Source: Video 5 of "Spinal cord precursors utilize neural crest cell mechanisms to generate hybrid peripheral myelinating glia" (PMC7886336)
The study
The authors use live imaging, mutants and drugs in zebrafish to ask where MEP glia, a type of glia found on spinal motor nerve roots, come from and what controls their development.

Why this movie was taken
It is the control for embryos treated with GM6001, a broad matrix metalloproteinase inhibitor; the text says controls received 1% DMSO alone from 36 hpf. The embryo is foxd3:mcherry;nkx2.2a:megfp. foxd3:mcherry labels MEP glia and neural crest-derived cells; nkx2.2a:megfp labels membranes of lateral floor plate cells in the ventral spinal cord and their derivatives, including perineurial glia. MEP glia carry both markers. Left panel: both channels, apparently mCherry in magenta and GFP in green. Right panel: magenta alone. The caption does not explain the white arrow. Spinning disc confocal, trunk probably in lateral view; one image every 10 min, 48 to 72 hpf, played at 10 fps. No clock or scale bar is visible.

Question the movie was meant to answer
What do cells carrying both markers do over this period in a control embryo, in position, shape and number?

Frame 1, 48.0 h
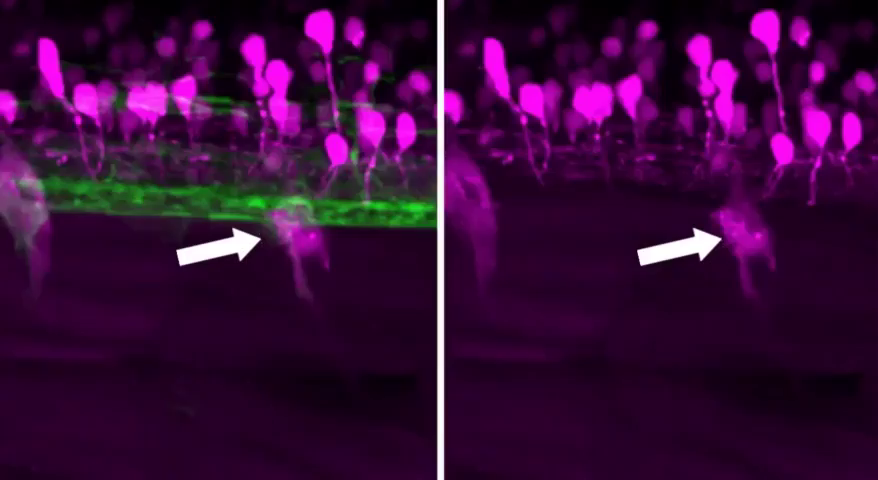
The motor exit point (MEP) is the gap in the ventral spinal cord where motor axons leave for the muscle, and glia already occupy it here. The axons are not specifically labelled, so the glia mark the roots. The nkx2.2a membrane reporter fills a continuous band of ventral cord that includes the lateral floor plate, a source of perineurial glia and, in other work, of MEP glia (PMC10562931). foxd3:mcherry fills many neuron-like cells higher in the cord, some with thin descending processes, so mCherry alone does not identify glia.

Neural crest cells also supply motor nerve glia. In other work, MEP glia myelinate motor axons near the cord and keep oligodendrocyte progenitors from leaving it. Matrix metalloproteinases cut extracellular matrix and some surface proteins and could help cells cross or remodel this border; with DMSO alone they should remain active, giving the baseline for GM6001.

At 48 h, both markers overlap at two presumed roots, the arrowed one and its neighbour, while the ventral border between them is nearly free of labelled cells. Two elements sit side by side at the arrow. One carries both markers and sends the longer ventral process, as a MEP glial cell reaching along axons would. The other is a compact mCherry-rich block with a shorter process and almost no nkx2.2a reporter, perhaps a neural crest-derived cell or foxd3-positive axons. Faint mCherry also reaches into the cord; one frame shows neither cell number nor direction of movement.

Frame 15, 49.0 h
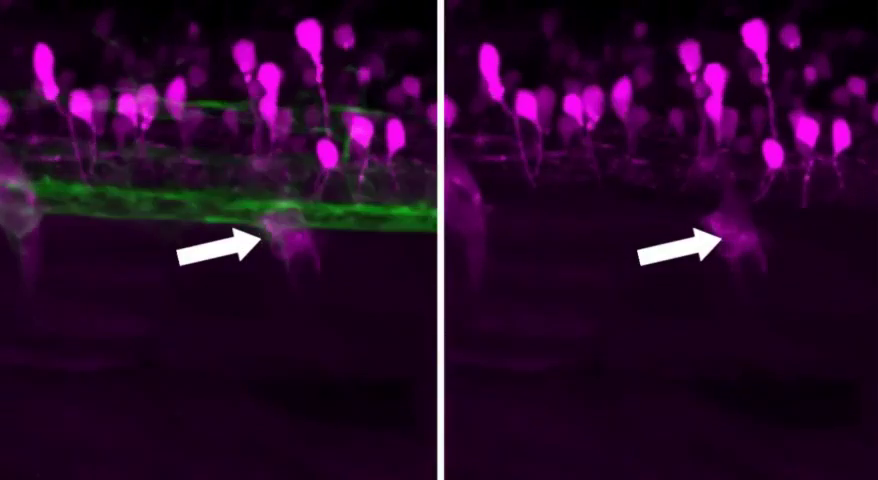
The double-marked glia at the arrowed root hold their place at the motor exit point but withdraw their longer ventral process. The cell body or small cluster stays pressed against the ventral edge of the cord, with nkx2.2a-positive membrane still arching over its top, so this hour shows no net migration out of the cord and no clear division.

The nkx2.2a-positive membrane of the longer process shortens step by step from its tip, beginning near 48.3 h, and by 49.0 h only a stub about a third of its first length remains. A faint mCherry thread stays along part of the same path, while the shorter, mCherry-rich process beside it persists. Shortening from the tip, with the stub still sharp and the cord's own reporter still bright, fits actin-driven retraction of a process that had been sampling axons and matrix. The distal part of the neighbouring root also fades and several neurons in the cord dim, so a small focus drift may add to the loss; regrowth or continued absence would help decide. The border between the two roots remains nearly free of labelled cells.

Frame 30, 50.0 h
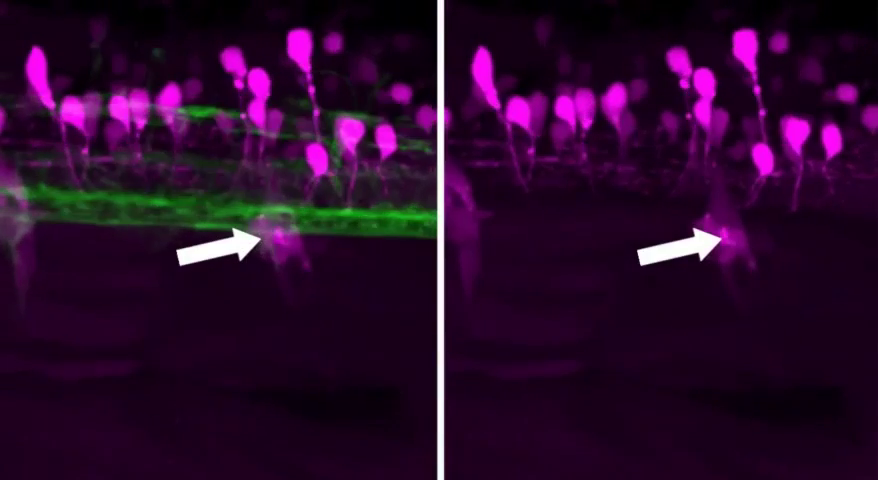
The arrowed glia remain anchored at the exit point and have not put their longer process back. A faint thread is visible beside the shorter process from about 49.5 h, but it carries only mCherry; nkx2.2a-positive membrane still ends in a short stub, although the neighbouring root's distal extension has become clearer. The glial process was therefore probably withdrawn rather than hidden by focus, and the thread may be a foxd3-positive axon or a very thin remnant. mCherry still tapers from the arrowed root into the cord, which could be glial cytoplasm spanning the border or overlap with foxd3-positive neuronal processes.

Inside the cord, an nkx2.2a-positive cell or process without obvious mCherry changes shape: a rounded membrane outline near 49.3–49.7 h becomes a narrow, dorsoventrally stretched strand by 50.0 h. It could be an oligodendrocyte-lineage cell, since these can express nkx2.2a, but its fate is unproven and it does not cross the border. No division or exit is visible.

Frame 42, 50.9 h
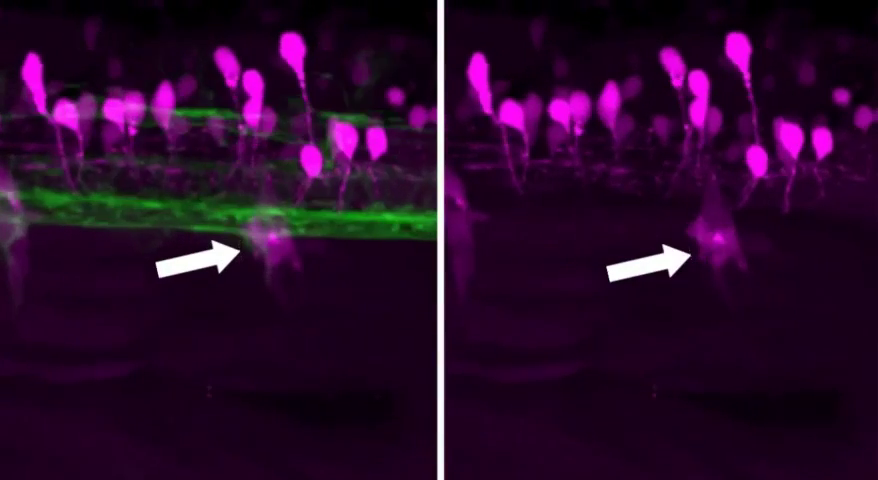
The arrowed glia keep their position and contacts at the motor exit point. The shorter mCherry-rich process persists throughout, and the path of the withdrawn process is still marked only by a faint mCherry thread beyond a short nkx2.2a-positive stub. The whole field drifts slightly, carrying neurons and roots together, so this is not migration along the cord.

The arrow's move at 50.9 h uncovers a lobe on one side of the body. It carries both mCherry and nkx2.2a-positive membrane, with a compact bright mCherry spot beside it. The lobe was hidden before, so it need not be new growth, and the spot is probably concentrated reporter within a cell rather than an extra cell. A broad mCherry wedge still narrows into the cord, as expected if a labelled cell straddles the border, though overlying neuronal processes remain possible. There is no visible division, and cell number is still unresolved.

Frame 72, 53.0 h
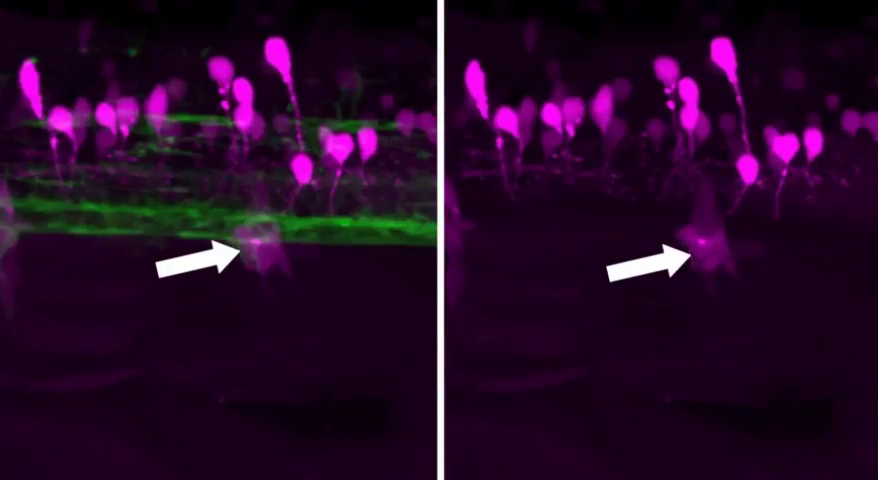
The arrowed glia keep remodelling at the motor exit point without leaving it. Once the shared drift of neurons and root is discounted, the body stays against the ventral cord, with nkx2.2a-positive membrane still curved over its top. The side lobe uncovered earlier persists throughout, so it is a lasting part of the cell or cluster. The shorter mCherry-rich process also remains; where the longer one was, a faint mCherry thread comes and goes and nkx2.2a-positive membrane has not grown back.

The bright mCherry spot holds its place until about 52.6 h, then lies nearer the lobe at 53.0 h. Reporter-rich cytoplasm or a vesicle may have shifted inside the glia, but one frame could also reflect focus. It does not separate into another cell.

Inside the cord, thin nkx2.2a-positive strands appear and disappear between frames, including one near 52.3 h, perhaps exploratory oligodendrocyte-lineage processes or fibres crossing the focal plane. None visibly crosses the border, and no division is evident.

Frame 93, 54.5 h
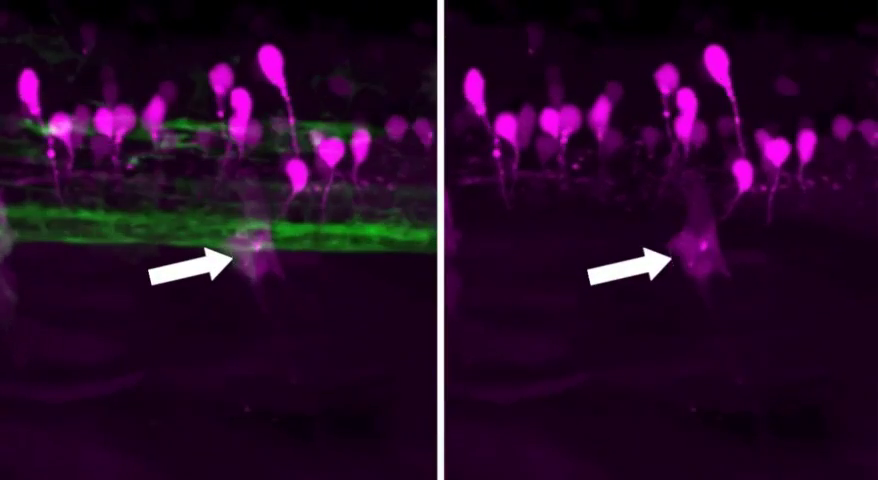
The arrowed glia stay anchored at the motor exit point, and most of the visible activity is now inside them. Measured against nearby neurons, the body neither advances along the root nor enters the cord. The side lobe and the shorter mCherry-rich process persist. A short nkx2.2a-positive point, which does not reach along the faint mCherry thread beyond it, is the only double-marked membrane on the path of the former longer process.

The bright mCherry spot returns to a more central position by 53.2 h, so its shift toward the lobe at 53.0 h was brief. Extra small spots then appear, including one near the lobe's upper edge at 53.8 h, while the main spot looks elongated by 54.0 h. These are probably mCherry-rich vesicles or lysosomes moving within the glia, since the reporter resists degradation. Small foxd3-positive fragments taken up from elsewhere are also possible, but no uptake is seen.

The broad mCherry wedge still spans the cord border. No division or separate cell emerges, so cell number remains unresolved.

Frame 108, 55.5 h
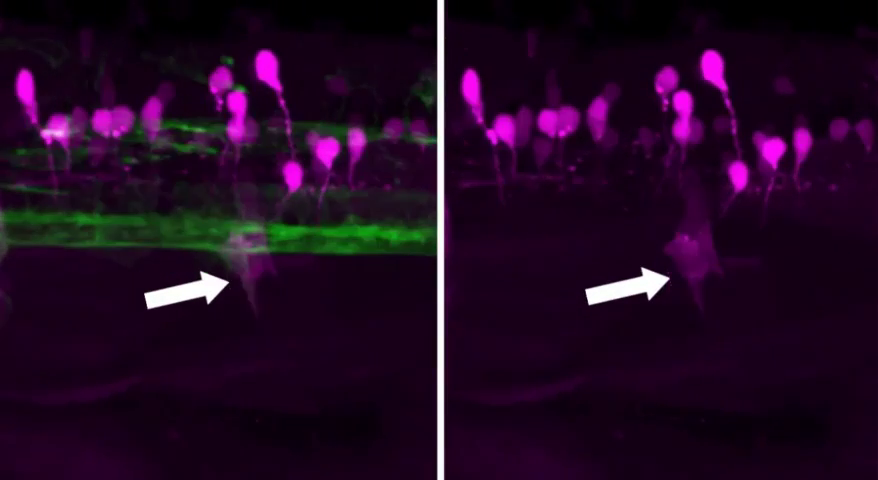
The arrowed glia stay at the exit point but send a new double-marked process onto the root. nkx2.2a-positive membrane, limited to a short point until now, lengthens from about 54.9 h along the path of the faint mCherry thread, and by 55.5 h forms a pointed taper carrying both markers and reaching farther from the cord, beyond the shared drift of the neurons. The glia are probably extending along an existing axon track after their withdrawal at 48–49 h. The shorter mCherry-rich process and the side lobe persist, and no cell body has yet left the border.

The main mCherry spot changes position and brightness between frames, then is small and dim near the cord side at 55.5 h. This fits reporter-rich vesicles moving or leaving focus, not a second cell.

Higher in the cord, small nkx2.2a-positive patches appear beside a foxd3-positive neuron from 55.3 h, perhaps oligodendrocyte-lineage processes touching it. They remain far from the border. No division is visible.

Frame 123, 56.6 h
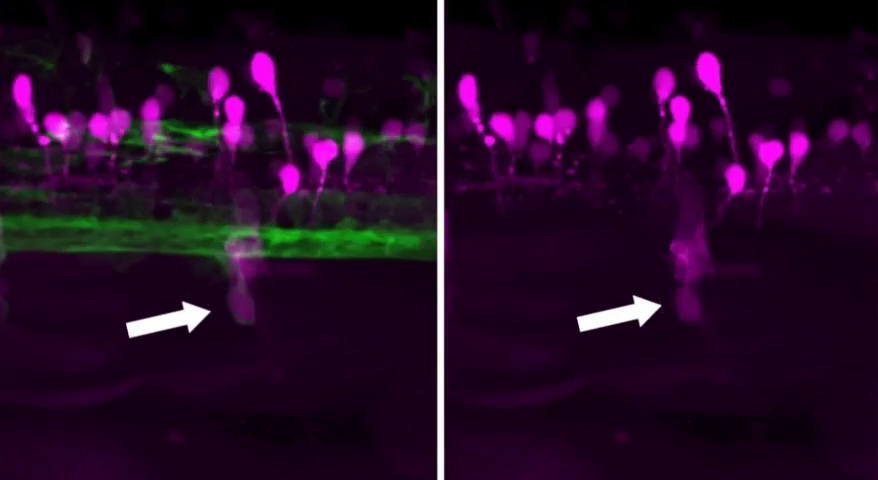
A glial cell body now appears to move out of the exit point along the motor root, the first clear change in position here. The double-marked process thickens from 55.7 h, bulges into a spindle by 56.0 h and becomes a blunt oval body by 56.6 h, joined to the cord edge by a narrow neck. Its tip first runs ahead, reaching about half as far again from the cord by 56.4 h, then draws partly back as the body rounds. The side lobe shrinks over the same period, so the cell's bulk, probably with its nucleus, seems to follow a leading process onto the root. In another control of this study, a nuclear nkx2.2a reporter shows a nucleus entering a similar process. In other work, MEP glia leave the cord at about this age (PMC6190867).

The mCherry-rich block that nearly lacks nkx2.2a reporter stays behind against the cord, so it is probably a different cell or axons rather than part of the exiting glia. No mitotic figure or cleavage is visible; the rounding could reflect translocation or approaching mitosis. Matrix metalloproteinases might ease this exit, but the control alone cannot show that.

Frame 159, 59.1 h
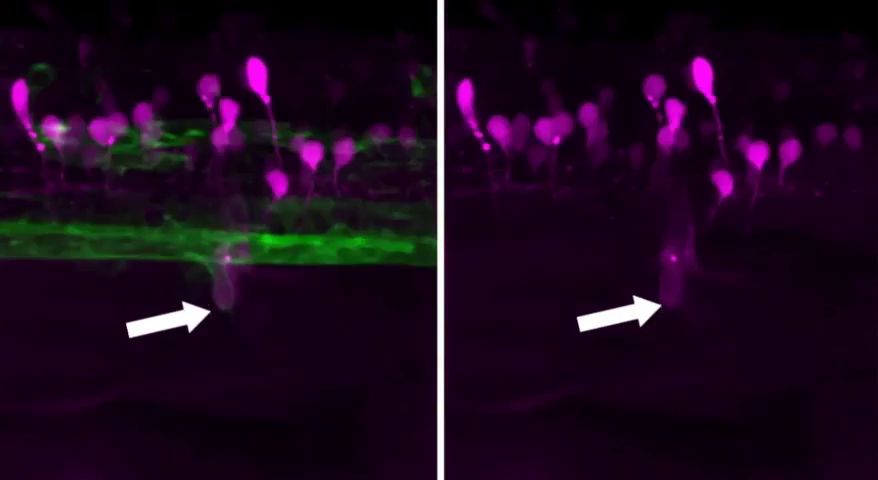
The exited glial cell stays on the motor root, just outside the cord and still attached to the exit point. It pulls its tip back by about a sixth between 56.6 and 57.2 h, holds that reach for more than an hour, and may shorten slightly again by 59.1 h, while the narrow neck broadens by 57.4 h. The body does not return into the cord, so the exit was a short, lasting displacement rather than the start of a long migration. No cleavage or pair of daughters appears in this interval.

mCherry-rich spots shift along the neck and one compact spot remains at the border, probably vesicles within the glia. A faint rounded outline persists inside the cord above the root and carries some mCherry. It could be a second cell, but overlap with neuronal processes remains possible.

Beside the root, a rounded nkx2.2a-positive outline with little mCherry bulges below the cord edge, clearest at 57.6–57.9 h, and thin membrane from the cord remains there afterwards. This could be perineurial glia beginning to spread at the exit point.

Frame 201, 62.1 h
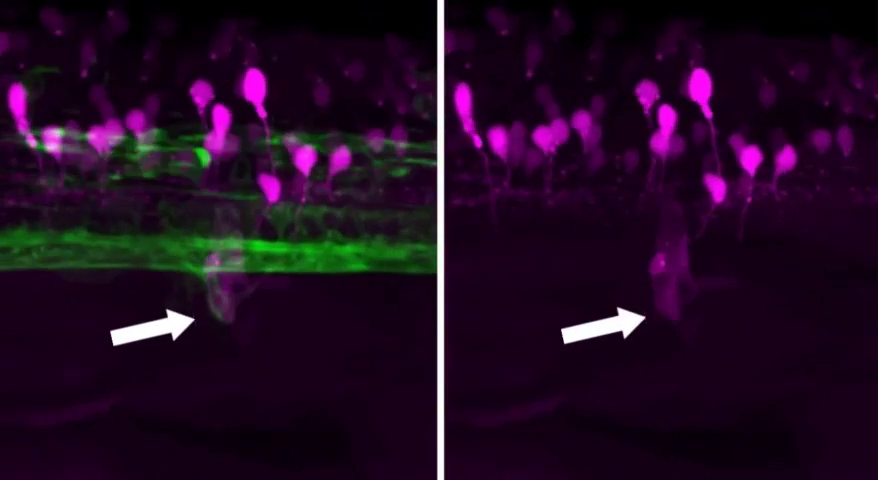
The exited glial cell divides on the motor root, outside the cord. At 59.8–60.0 h the distal body rounds up, nkx2.2a-positive membrane gathers into a cap at its distal end, and a band poor in mCherry crosses it, perhaps condensed chromosomes. By 60.2 h a transverse membrane wall splits the body, and one compartment near the cord and one farther out stay separated through 61.6 h. Another control of this study shows the same rounding, distal cap and wall, and a third, with a nuclear reporter, shows a cell splitting along the root into two stacked nuclei. Without a nuclear marker here, two daughters remain a strong inference rather than proof. In other work, MEP glia divide after leaving the cord and populate the root (PMC6190867).

The distal daughter tapers well beyond the mother's reach from 60.6 to 61.6 h and is blunt and back near the 59.1 h length by 62.1 h, probably probing motor axons as it spreads again, although a tip leaving focus could exaggerate the shortening. The base stays at the exit point, where mCherry-rich spots persist. A faint nkx2.2a-positive side branch leaves the root by 61.9 h.

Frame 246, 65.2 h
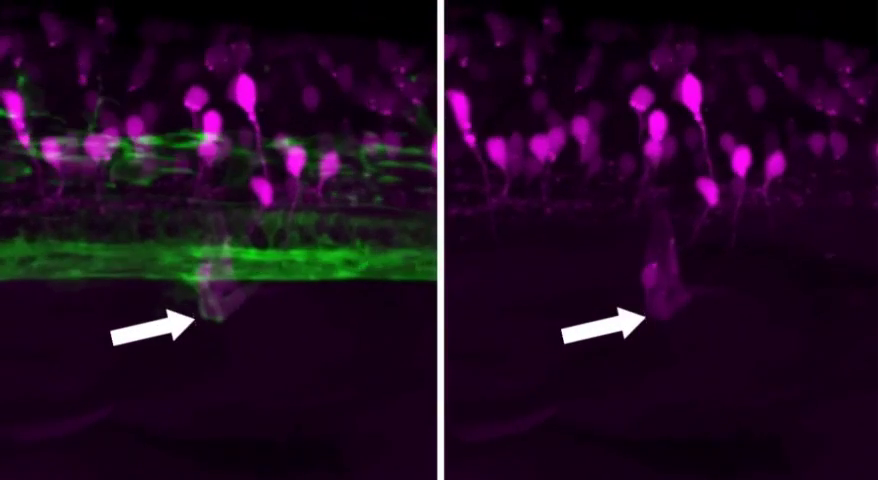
The double-marked glia pull in along the motor root and broaden sideways, still anchored at the exit point. Two membrane-bounded profiles, probably the daughters of the recent division, now overlap side by side instead of lying end to end: a rounded one edged by nkx2.2a-positive membrane near the cord, and an mCherry-richer one that tapers farther out through 64.0 h. The tip then becomes blunt and pulls back by about a third by 65.2 h, even after allowing for the embryo's drift. Meanwhile an oblique arm carrying both markers thickens from the distal body toward the cord edge, where only a faint branch was visible before. The glia are probably moving volume into this arm, perhaps to wrap more axons. A perineurial glial membrane overlapping the root could contribute to the outlines.

Inside the cord, an nkx2.2a-positive cell divides. It rounds into a single bright ring at 63.3–63.6 h, a membrane wall splits the ring into two compartments by 63.8 h, and both are still visible at 64.0 h, one fainter, before the outlines become irregular by 64.2 h. It is probably an oligodendrocyte progenitor, although no lineage marker confirms that, and it stays away from the exit point.

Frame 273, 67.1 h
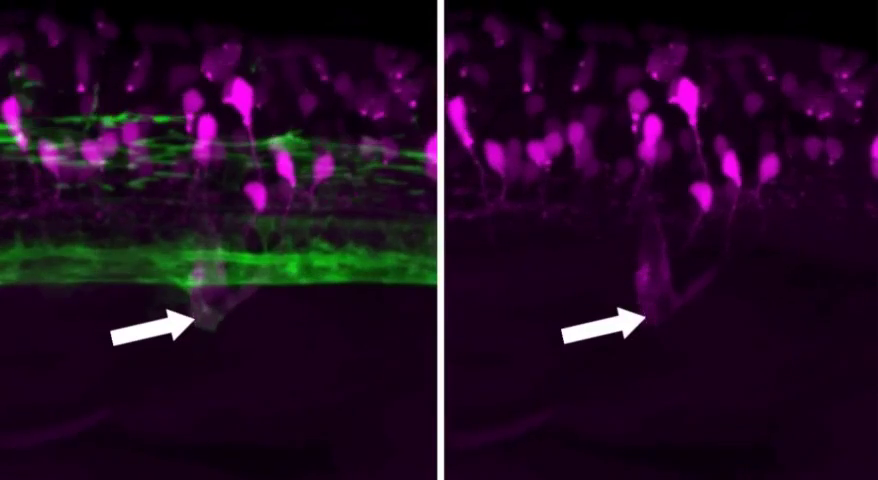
The double-marked glia hold their position at the motor exit point, while their oblique arm turns out to line up with a neuron. By 66.5 h, and clearly at 67.1 h, the arm continues as a thin mCherry process rising past the ventral cord toward a foxd3-positive cell body. Along its thicker part outside the cord the arm carries nkx2.2a-positive membrane as well as mCherry, whereas the mCherry-rich block beside it has almost none. The arm is therefore probably a glial branch, or one daughter stretching out, that follows a labelled axon; depth overlap between a glial process and an unrelated neurite remains possible. In another control of this study, an nkx2.2a-positive nucleus lies within a similar arm, and in other work the descendants of these glia ensheath both dorsal and ventral motor root projections by 72 h (PMC4181976).

The root tip shifts little beyond the embryo's drift, so the glia neither advance nor retreat clearly, and no division is visible.

Higher in the cord, an nkx2.2a-positive cell or process appears at 65.9 h, and by 67.1 h has stretched into a long beaded strand along the cord, consistent with oligodendrocyte-lineage cells extending processes. It remains far from the exit point.

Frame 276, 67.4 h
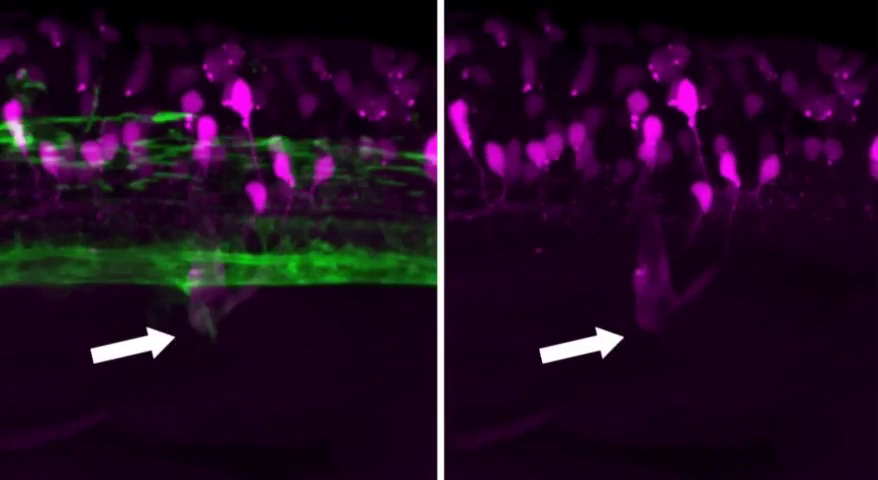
The double-marked glia push slightly farther along the motor root while staying anchored at the exit point. By 67.4 h the root's blunt mCherry-rich end lies a little farther from the cord and nkx2.2a-positive membrane runs to a pointed tip beyond it, although nearby neurons have not moved. The glia are probably extending an exploratory protrusion along motor axons, as at 60.6–61.6 h. The arrow's move also uncovers one side of the tip, and a focus change could add length, so this single step is not yet migration. Faint nkx2.2a-positive membrane beside the root may be a thin glial sheet.

The oblique arm still carries both markers and lines up with the neurite, as expected of a glial branch following an axon. A compact mCherry spot near the border sharpens without separating, and no division is visible. Inside the cord, the long nkx2.2a-positive strand thickens at one end, consistent with continued remodelling of an oligodendrocyte-lineage process.

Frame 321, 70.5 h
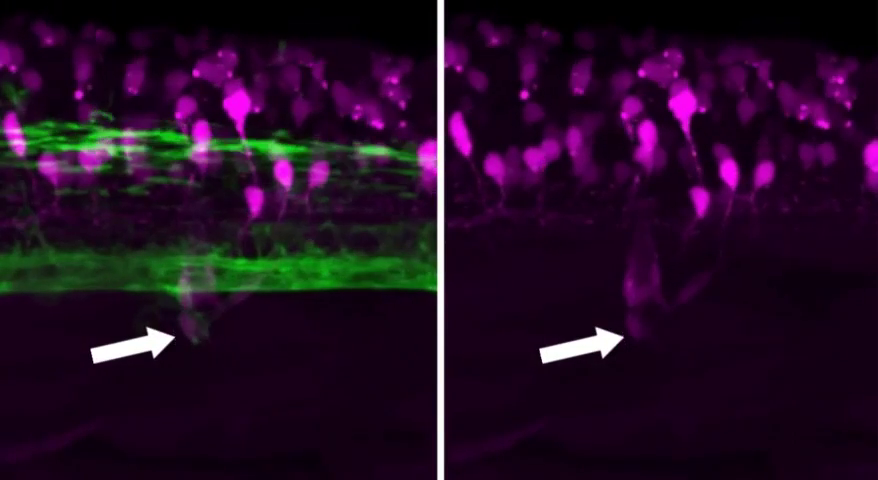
Inside the cord, an oligodendrocyte-lineage cell is probably spreading several processes along axons while the glia at the motor exit point hold position. nkx2.2a-positive membrane gathers into a dense patch by 68.0 h, then reaches progressively along the cord and separates into parallel strands. By 70.5 h these pass the neurons above the arrowed root. Such a pattern would fit early ensheathment, but no myelin marker is present, and several cells or a shift in focal plane could contribute. The strands stay far from the exit point.

At the root, the tip gains no lasting distance beyond the shared drift, so the protrusion at 67.4 h did not become migration. From 69.0 h the mCherry narrows just outside the cord, leaving a distal lobe with both markers, edged by nkx2.2a-positive membrane. It is probably one of the daughters of the earlier division; the mCherry left against the cord beside the neck has almost no nkx2.2a reporter and looks like the separate foxd3-positive element present since the start. No new division is seen. The compact border spot fades by 70.5 h, as a vesicle dispersing or leaving focus would, and the oblique arm persists with both markers, though dimmer.

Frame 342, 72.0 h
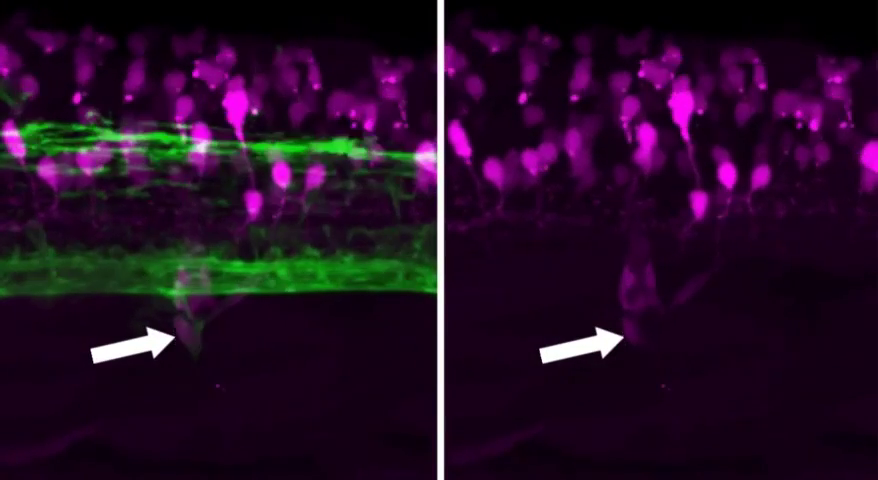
The double-marked glia end the movie anchored at the motor exit point, probing a little farther along the root. Their distal lobe is blunt through 71.5 h, then nkx2.2a-positive membrane tapers to a point slightly farther from the cord by 71.8–72.0 h, while mCherry hardly advances and neurons hold still. This fits a thin protrusion rather than movement of a cell body. At the border, mCherry now outlines a dark centre. The part of this element outside the cord has almost no nkx2.2a reporter, so it is probably a separate foxd3-positive cell, with the dark centre a vacuole, a nucleus or unlabelled axons; the same study's other movies show a similar mCherry-only body at the exit point. The oblique double-marked arm persists.

Inside the cord, nkx2.2a-positive membrane thickens and joins separate segments along the upper tract, consistent with oligodendrocyte-lineage processes spreading along axons.

Over 24 h, this control shows a double-marked glial cell withdraw a process, regrow it, move its body onto the root at 55.5–56.6 h and divide there near 60 h, very probably into two daughters that stay close to the exit point as a lobe and an oblique arm. There is no sustained migration along the root.

